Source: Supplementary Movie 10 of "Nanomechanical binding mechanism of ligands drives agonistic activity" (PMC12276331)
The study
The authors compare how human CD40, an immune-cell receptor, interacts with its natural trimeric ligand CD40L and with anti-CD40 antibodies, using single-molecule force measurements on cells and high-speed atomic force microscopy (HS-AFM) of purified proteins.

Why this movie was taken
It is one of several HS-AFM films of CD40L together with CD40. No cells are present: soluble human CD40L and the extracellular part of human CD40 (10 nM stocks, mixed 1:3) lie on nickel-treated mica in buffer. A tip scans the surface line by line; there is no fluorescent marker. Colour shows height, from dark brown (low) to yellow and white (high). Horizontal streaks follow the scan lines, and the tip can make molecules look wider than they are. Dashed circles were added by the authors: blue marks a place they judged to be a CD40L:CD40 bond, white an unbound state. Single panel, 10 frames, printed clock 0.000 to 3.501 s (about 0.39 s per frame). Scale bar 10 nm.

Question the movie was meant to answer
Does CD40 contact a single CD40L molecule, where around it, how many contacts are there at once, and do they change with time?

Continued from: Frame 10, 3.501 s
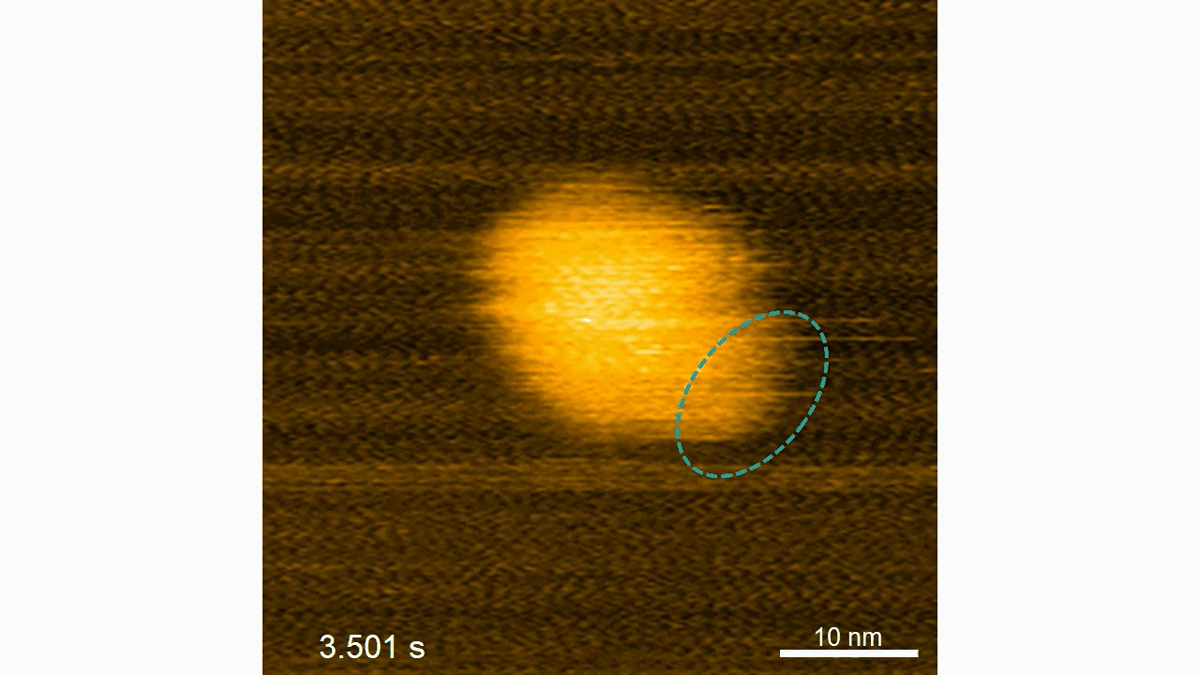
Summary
CD40L is a trimer with three potential CD40-binding sites, one at each groove between subunits. On cells, this lets one ligand gather several receptors and start signalling through their tails. Here, purified ectodomains show only binding. One compact particle, most likely a CD40L trimer, stays intact throughout. It begins with no marked partner (0.000 s). Weak, streaky relief that is probably CD40 then appears beside it, judged unbound at one place (0.389 s) and at two (0.778 s). By 1.167 s the authors judge two contacts bound on well-separated flanks, and still two at 1.556 s. At 1.945 s the upper one is called unbound, reduced to ragged streaks, and by 2.334 s it is gone. The lower contact is marked bound in every scan from 1.167 to 3.501 s, moves with the ligand and shows no sign of fading. If one molecule is responsible, that bond lasted at least 2.3 s, and the movie ends before any release.

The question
The movie answers partly. CD40 probably does contact a single CD40L, at its periphery: a persistent lower flank and a transient upper one, about 150° apart at 1.167 s, loosely compatible with two of three grooves. An approach at a third place, between them on the rim, was marked only as unbound. Judged bonds number none up to 0.778 s, two at 1.167 and 1.556 s, then one from 1.945 s onward, so occupancy changes with time and one contact can be lost while another remains. The relief supports these calls: a lobe appears on the upper flank and goes, and the lower shoulder grows by about half at 1.167 s and stays. Still, touching is not proof of docking. Exact grooves, whether each contact is one CD40 or a small assembly, and any third bond stay undetermined, as do exchanges faster than 0.39 s.

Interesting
First, the two contacts differ in persistence: at least 2.3 s for the lower, but only two consecutive scans for the upper. Mica could hinder one site, chance could decide, or the tip could dislodge one receptor, as scanning does even to biotin-streptavidin bonds (PMC7496922). Confidence in a true site difference is low. Dwell times from many trimers, at varied tip force and ligand orientation, would test it.

Second, the upper contact passes through stages: a smooth lobe (1.167 s), streaks with as much relief (1.556 s), fewer streaks further around the rim (1.945 s), then nothing (2.334 s). CD40 may loosen and slide along the ligand before leaving. Confidence is low to moderate, since tip dragging could mimic this. Faster line scanning across the contact, and a reversed scan direction, would test it.

Third, the ligand already has a broad, lopsided, streaky skirt at 0.000 s. The authors' film of CD40L alone shows streaks on the same side, so these need no CD40, but those particles are only about 14 nm wide against 19-20 nm here. A blunter tip is the simplest reason; a flush-lying CD40 could also go uncounted, so occupancy might be underestimated. Confidence is low. Imaging CD40L before and after adding CD40, or with a binding-deficient CD40, under the same tip would decide.

